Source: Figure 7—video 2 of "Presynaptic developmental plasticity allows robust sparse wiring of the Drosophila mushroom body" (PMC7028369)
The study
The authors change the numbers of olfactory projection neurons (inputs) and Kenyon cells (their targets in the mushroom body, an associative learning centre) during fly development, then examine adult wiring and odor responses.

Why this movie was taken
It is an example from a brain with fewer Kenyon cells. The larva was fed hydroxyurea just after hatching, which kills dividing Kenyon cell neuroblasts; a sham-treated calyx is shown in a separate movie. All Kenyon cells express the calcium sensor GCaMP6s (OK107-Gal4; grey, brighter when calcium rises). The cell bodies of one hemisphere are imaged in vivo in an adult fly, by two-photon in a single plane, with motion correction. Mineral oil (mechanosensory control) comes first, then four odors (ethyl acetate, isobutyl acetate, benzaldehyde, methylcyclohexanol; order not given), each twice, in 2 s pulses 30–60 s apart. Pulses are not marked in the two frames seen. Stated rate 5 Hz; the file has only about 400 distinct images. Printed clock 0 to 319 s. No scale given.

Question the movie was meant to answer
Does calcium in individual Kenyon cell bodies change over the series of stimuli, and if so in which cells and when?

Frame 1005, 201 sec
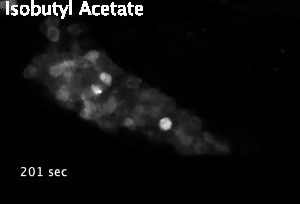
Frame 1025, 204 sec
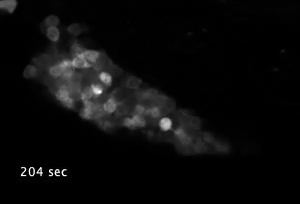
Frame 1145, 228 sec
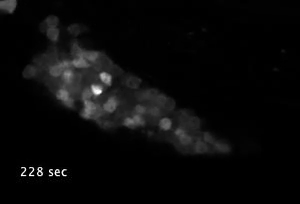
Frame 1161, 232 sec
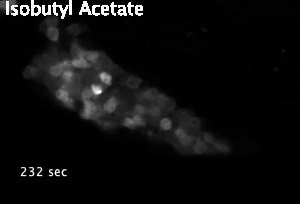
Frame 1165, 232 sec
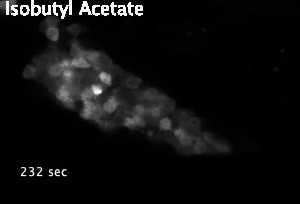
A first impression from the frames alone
Some Kenyon cells respond more strongly to the second isobutyl acetate pulse, although the cluster gains less. Frames: the upper-edge pair is only moderately bright after the first pulse (204-228 s). At 237 s it becomes the most prominent group of responders and stays high through 255 s. A soma toward the narrow end also stands out at 237 s more than at 204 s. Earlier measurements give a cluster gain of about 45% for the first pulse and about 30% for the second. Inference: this may be cell-specific facilitation, such as calcium left from the first pulse, raised excitability, or APL inhibition that weakens on repetition. General adaptation would predict the opposite. A nonlinear sensor working from a raised baseline could exaggerate the effect.

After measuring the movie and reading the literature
Few mushroom-body cells gain slightly on odor repeat
In one fly, two neighbouring memory-centre neurons brightened about a fifth more at the second pulse of an odor than at the first, but their striking brightness comes as much from signal that had not yet faded, and a small focus change cannot be excluded.

The tests that would show facilitation cannot be run here: there is one pair of isobutyl acetate pulses in one treated fly, with no repeats, no varied interval, no record of inputs or APL, and no focus reference. On the authors' own measure, Δf/f, the claim fails in 3 of 3 named cells.

What is seen: the two adjoining upper-edge somata gained 79 then 98, and 68 then 83 grey levels, ratios 1.24 and 1.21. The narrow-end soma gained 38 then 40. Moving the ROIs kept the pair above 1.1. A fixed-window measure supports the lower soma (z=2.5) but not the upper one (z=1.4). No-odor pseudo-pulses produced at most +2.7 in these cells, so noise does not make the excess. In the cluster, 4 of 18 responders exceed 1.1 and the other 15 have a median of 0.84.

The striking display is mostly summation. Signal from the first pulse had not cleared after 32 s, so the pair started from about twice its original level, and 22 of 23 responders reached a higher absolute level.

Is the remaining 20% special? The evidence is split. As ratios, the pair is unremarkable (robust z about 1.6), and 9 of 33 sham responders also exceed 1.1. As absolute gains, it lies 4-5 residual SD above the trend of the other cells, though that trend is extrapolated, and no top-ratio sham cell matches it. The sham cluster also adapts little by the peak measure (median 0.98), so general adaptation is not a firm background.

Focus is a live rival. At ethyl acetate onset (frames 1315-1321) the upper soma loses 40% in 0.6 s while others jump up; GCaMP6s cannot fall that fast, so the plane moved. All three upper-edge ROIs have high second-pulse ratios and all lose brightness in that shift, which would fit slow drift. But no step occurs at the second pulse, and across 18 cells ratio does not follow focus sensitivity (rho=-0.30, p=0.22).

The source paper states that enduring increases followed the first isobutyl acetate pulse in some animals, and analysed only second pulses because first exposure can alter later responses in locust. Figure 7 and its supplement show no first-versus-second comparison. Lüdke et al. (PMC5960692) describe prolonged somatic calcium and reproducible patterns across two trials.

Verdict: a modest raw increase in 2 of 3 named cells is seen; its cause is untested. Ordinary variation is likelier than drift or facilitation. Uncleared signal raises second-pulse brightness and lowers second-pulse Δf/f, which should be considered in repeat comparisons.

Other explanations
Axial drift or neighbour overlap, about 20%. For: all 3 of 3 upper-edge ROIs have high ratios (1.24, 1.21, 2.10), the last in a dim, overlapping soma; all three lose brightness at the focus shift of frames 1315-1321 (fractions -0.43, -0.13, -0.17; median of responders -0.04). There the upper soma drops 132 to 81 in 0.6 s, too fast for GCaMP6s, while other somata jump up. Locally the excess map correlates -0.68 with that shift, partly through shared brightness. Against: no step at 229-237 s (falling-pixel score 0.03-0.05 at frames 1162-1168, versus 3.44 at frame 1318); across 18 cells ratio versus shift gives rho=-0.30, p=0.22, so no cluster-wide relation is shown.
Cell-specific facilitation, about 15%. For: ratio 1.2, additive outlier, quiet pseudo-pulses. Against: 0 of 3 in Δf/f; third cell near 1; upper soma not significant by fixed window. Residual calcium, excitability and APL are all untested: no input, APL or interval data.
Sensor nonlinearity, about 10%. Against a general effect: ratio versus baseline rise rho=0.26, p=0.30, n=18.

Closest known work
Nearest opened: PMC5960692 (Lüdke 2018; passages read). Same: prolonged odor-specific calcium in Kenyon cell somata, with patterns that correlate between trials 1 and 2. Differs: 10 s pulses, other odors; the passages read report pattern similarity, not per-cell gain. Source PMC7028369 (passages read): enduring rise after first IBA. Left as new: only the per-cell count of larger second increments in these two movies, and a roughly 20% excess in one pair of cells.
Not opened: Stopfer and Laurent 1999 (known from the source's citation; not found); PMC7541083 and PMC8741211 on APL (listed).

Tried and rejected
Rejected: clipping in the pair; in-plane drift; abrupt focus jump at pulse 2, by a measure that finds the frame-1318 jump; measurement noise, by pseudo-pulses.
Inconclusive: nuclear filling as a sign of plane change; slow axial drift.
Not used: mineral oil and ethyl acetate as facilitation controls, since their changes mix signs across cells with steps.
Cannot be run: more repeats, varied intervals, projection neuron or APL imaging, raw-data z reference.

